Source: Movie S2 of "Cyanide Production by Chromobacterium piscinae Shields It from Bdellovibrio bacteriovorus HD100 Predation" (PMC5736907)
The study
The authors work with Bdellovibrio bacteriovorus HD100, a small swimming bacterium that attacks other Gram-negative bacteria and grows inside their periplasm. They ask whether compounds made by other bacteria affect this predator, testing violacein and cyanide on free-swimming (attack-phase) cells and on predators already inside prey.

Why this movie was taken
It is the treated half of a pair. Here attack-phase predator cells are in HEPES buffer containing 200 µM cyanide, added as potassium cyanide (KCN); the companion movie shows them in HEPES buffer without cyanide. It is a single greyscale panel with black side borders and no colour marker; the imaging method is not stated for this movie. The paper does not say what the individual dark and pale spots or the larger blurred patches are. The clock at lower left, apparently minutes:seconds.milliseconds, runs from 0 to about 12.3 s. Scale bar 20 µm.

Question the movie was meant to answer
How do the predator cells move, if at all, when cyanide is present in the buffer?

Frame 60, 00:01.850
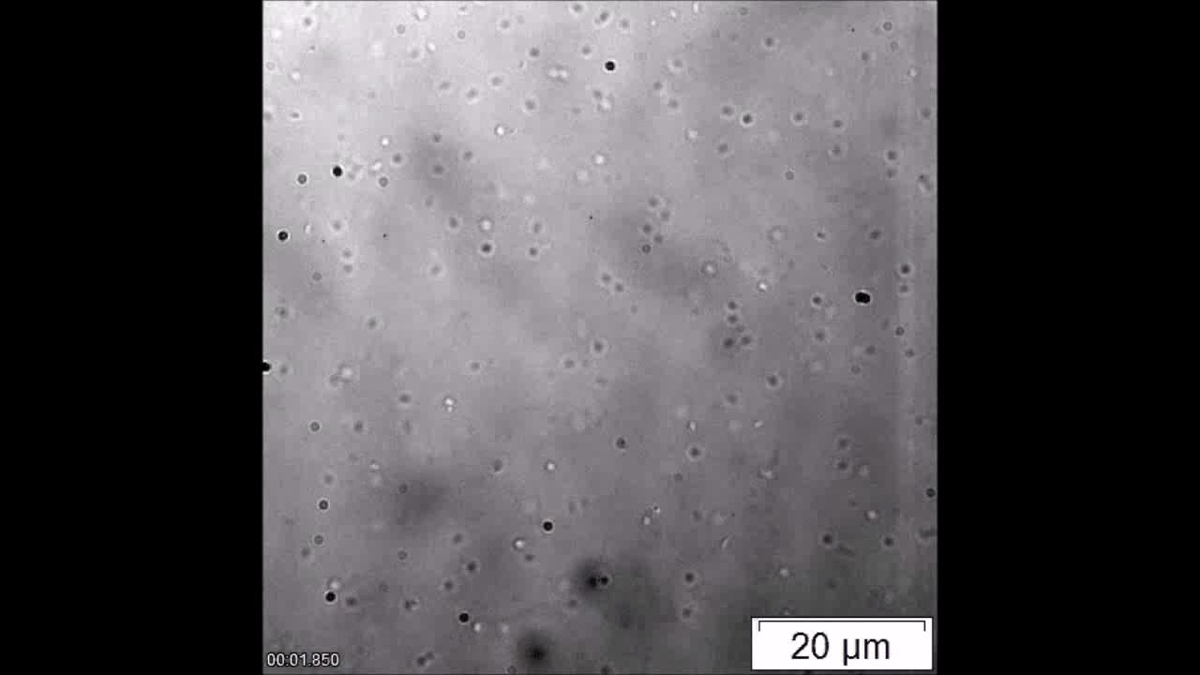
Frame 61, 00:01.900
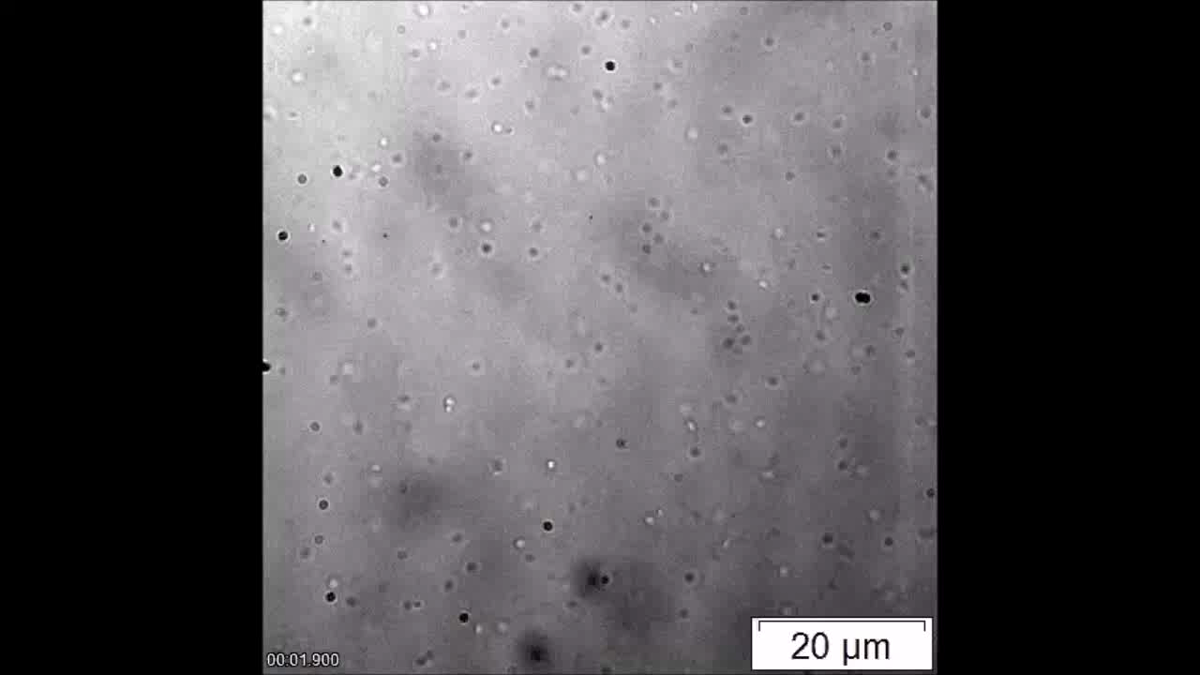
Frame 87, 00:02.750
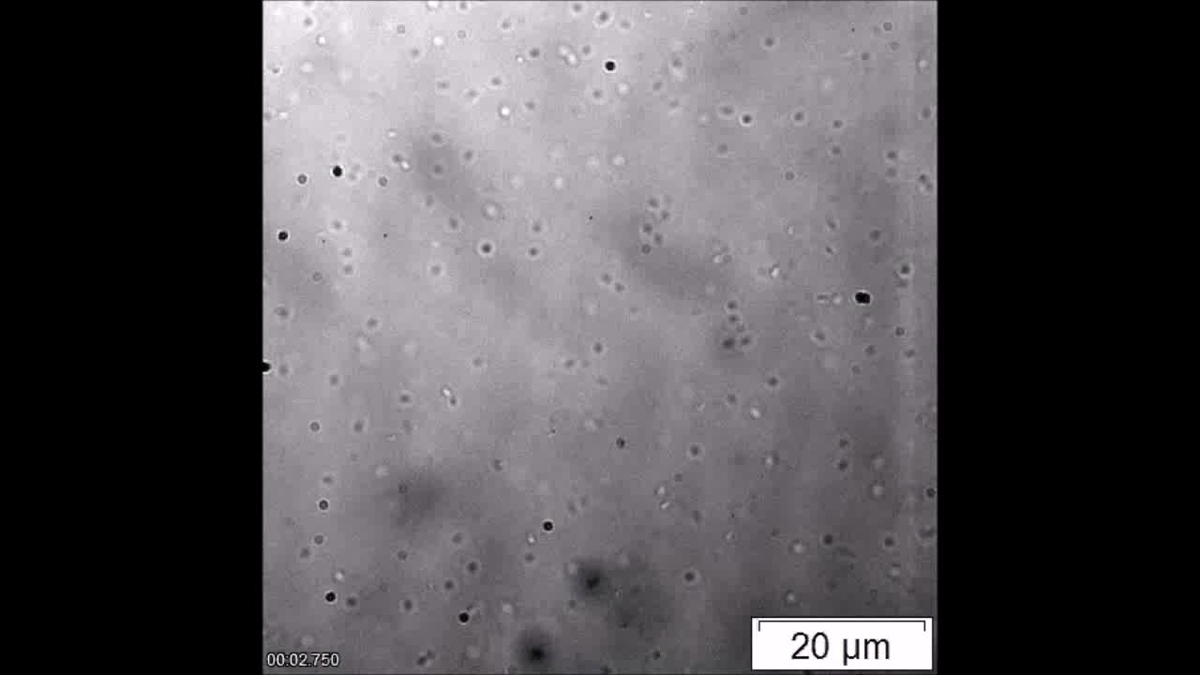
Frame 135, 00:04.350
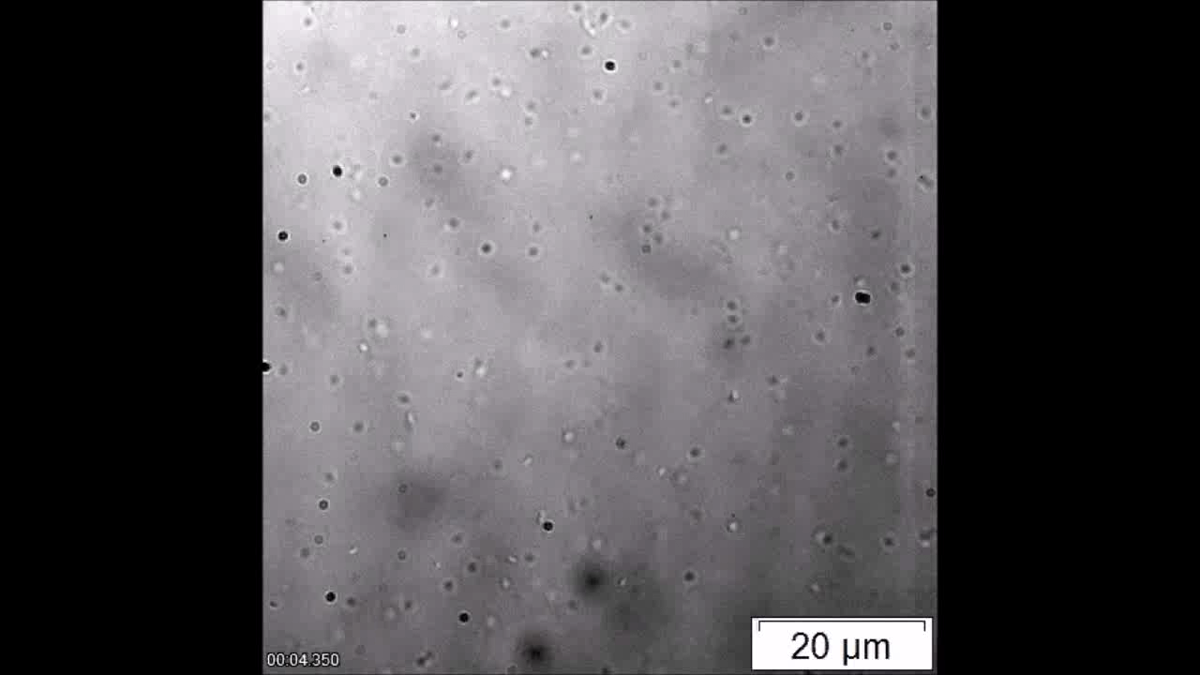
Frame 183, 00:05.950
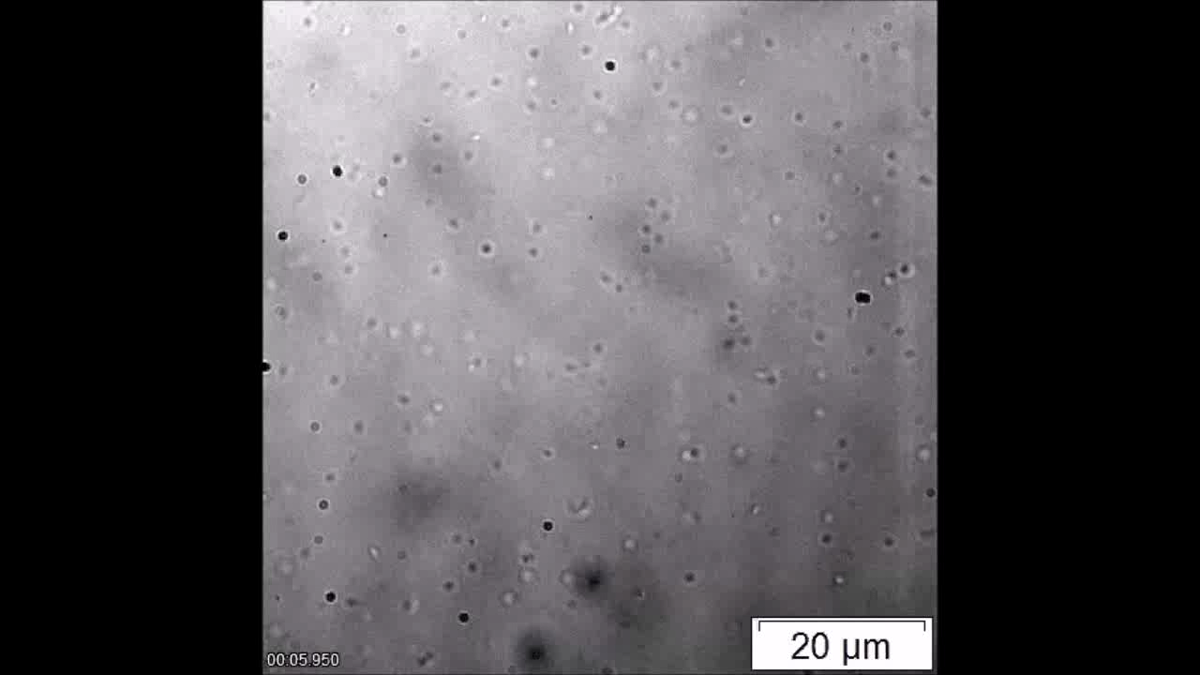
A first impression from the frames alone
Running cells are dark, and turn pale when the run ends. Seen, as recorded in the notes: all four runners are dark while running. One turns pale and fades at the end of its run, another turns pale and stops, and at the left edge a pale, slow spot replaces the runner after it meets a neighbour. Most passive drifters are pale. Inference: dark probably means close to the focused surface, so loss of thrust and departure from the surface may coincide. Established: in other flagellated bacteria, swimming thrust holds cells near walls hydrodynamically. A cell whose motor stalls could therefore be released and diffuse into the liquid. The reverse is also possible: a cell leaves the focal depth and only seems to stop because its remaining motion is along the optical axis. Either way, contrast may report motor state indirectly, and runs may be visible only at the surface, so the count of swimmers may be biased.

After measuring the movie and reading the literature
Cells change shade with depth, not swimming state
Two of four dark swimming cells in cyanide do turn pale as they slow, but other cells swim while pale, pause while dark or switch the other way, so the shade most likely shows which side of focus a cell is on rather than whether its motor is working.

The decisive test, a focus series on stuck cells, cannot be run here, so depth as the cause of shade is inferred. What can be tested is whether shade follows swimming.

The four dark runners are real, but only two of three claimed run ends hold. At the centre, a cell moving at 8-13 um/s fades to nothing, reappears as a compact pale spot, broadens and vanishes as it slows. At the left edge a runner meets a fixed dark neighbour and a pale spot emerges; overlap leaves identity probable. The upper-right case is a swap: the cell crosses a pale blob already there and runs on, dark.

Other cells break the rule. The bottom runner slows to 2.6 um/s and recovers while dark. The upper-right cell had moved at up to 11.8 um/s while pale and darkened before its long run. Another reaches about 13 um/s while pale.

The untreated movie has far more swimmers. There 372 of 780 pale and 482 of 939 dark tracks exceed 10 um/s, and cells flip shade both ways while still swimming (galleries in checks, with some tracker swaps). A motor-state readout is therefore very unlikely.

The evidence is not all one way. In cyanide the fastest windows are mostly dark (12 of 570 against 4 of 2819), and 5 of 131 dark against 4 of 556 pale tracks run. In the control, when a flip goes with a large speed change, the dark side is the faster in 39 of 54, and in 24 of 30 after possible swaps are removed. Shade and motility are thus correlated. Spots fixed in one movie only are 104 dark and 1 pale in cyanide, but 24 dark and 55 pale in the control. That supports the reader's view that dark is the surface side in the treated movie, and suggests the focus was set differently in the control. If so, slowing goes with leaving the fixed layer in one movie and approaching it in the other, which does not favour release by motor stall as a general rule.

The dark, invisible, pale sequence is what a small transparent object gives in bright field when it crosses focus (PMC3928359); ambiguity between stopping and moving along the axis is also known (PMC4659942). Fading rate does not separate them.

The source paper gives only mean speeds; none of its four figures shows tracks. What remains is a caution about reading stops from 2D movies, and an untested hint of depth layering resting on few cells.

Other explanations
1. Swimmers and drifters occupy different depth layers, so shade correlates with motility without reporting it: about 50%, compatible with the main explanation. For: 104 of 105 unique fixed spots in S2 are dark, which supports the reader's inference that dark is the surface side there; fast windows are mostly dark. Against: about seven treated runs, one cell counted twice; some fixed spots may be debris.
2. Motor stall releases cells from the surface: about 8%. For: 2 run ends in S2, and the dark layer is probably the surface layer. Against: one pause while dark, at least two pale movers, one reverse flip before a run. In S1, where unique fixed spots are mostly pale, slowing still accompanies dark-to-pale flips, so there it would be towards the fixed layer, the opposite direction. Depth side is inferred in both.
3. Contrast directly reports motor state: under 3%, since many S1 cells flip while running both ways.
4. Identity swap with a pale drifter: shown upper right, about 20% at the left edge, very unlikely at the centre. In S1, possible swaps are 24 of 54 speed-changing flips.
5. Active axial swimming versus passive fading after a stop: cannot tell; 176 of 3323 passive pale windows (80 of 289 tracks) fade as much in 0.3 s, including tracking losses.
6. Compression or exposure artefact: about 1%; changes are local, last several distinct images and differ in timing between cells.

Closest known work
Nearest: PMC3928359 (opened passages). Bright-field image of a phase object changes from negative to positive with defocus and is least visible at focus. It used beads, microtubules and stationary bacteria, not swimmers.
PMC4659942 (opened passages): in 2D a stationary bacterium cannot be told from one moving along the axis, and focal-plane slicing biases run statistics. It used phase contrast with 3D tracking, no Bdellovibrio or cyanide.
PMC12423643 (opened passages): surface dwell times and accumulation by holography; no poisoned motor.
PMC5736907 (opened): the source; speed only.
Left as new: only the untested possibility of depth layering in cyanide-treated Bdellovibrio. Two searches showed no matching title or opening.

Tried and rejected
A first polarity tally read the wrong column; corrected in a check. A first runner list was mostly jitter and linking errors. A check crashed after part of its output; redone in a check. Fading rate was rejected as a test of axial motion. My first draft claimed simply that pale and dark run equally often in S1; that holds at the 10 um/s threshold but not at 7 (dark more) or 15 (pale more), and flips with speed change favour dark as the fast side, so the claim was narrowed. A separate stop-only test was not significant (14/87 against 5/62, p=0.21). Automatic counts in S1 include tracker swaps.

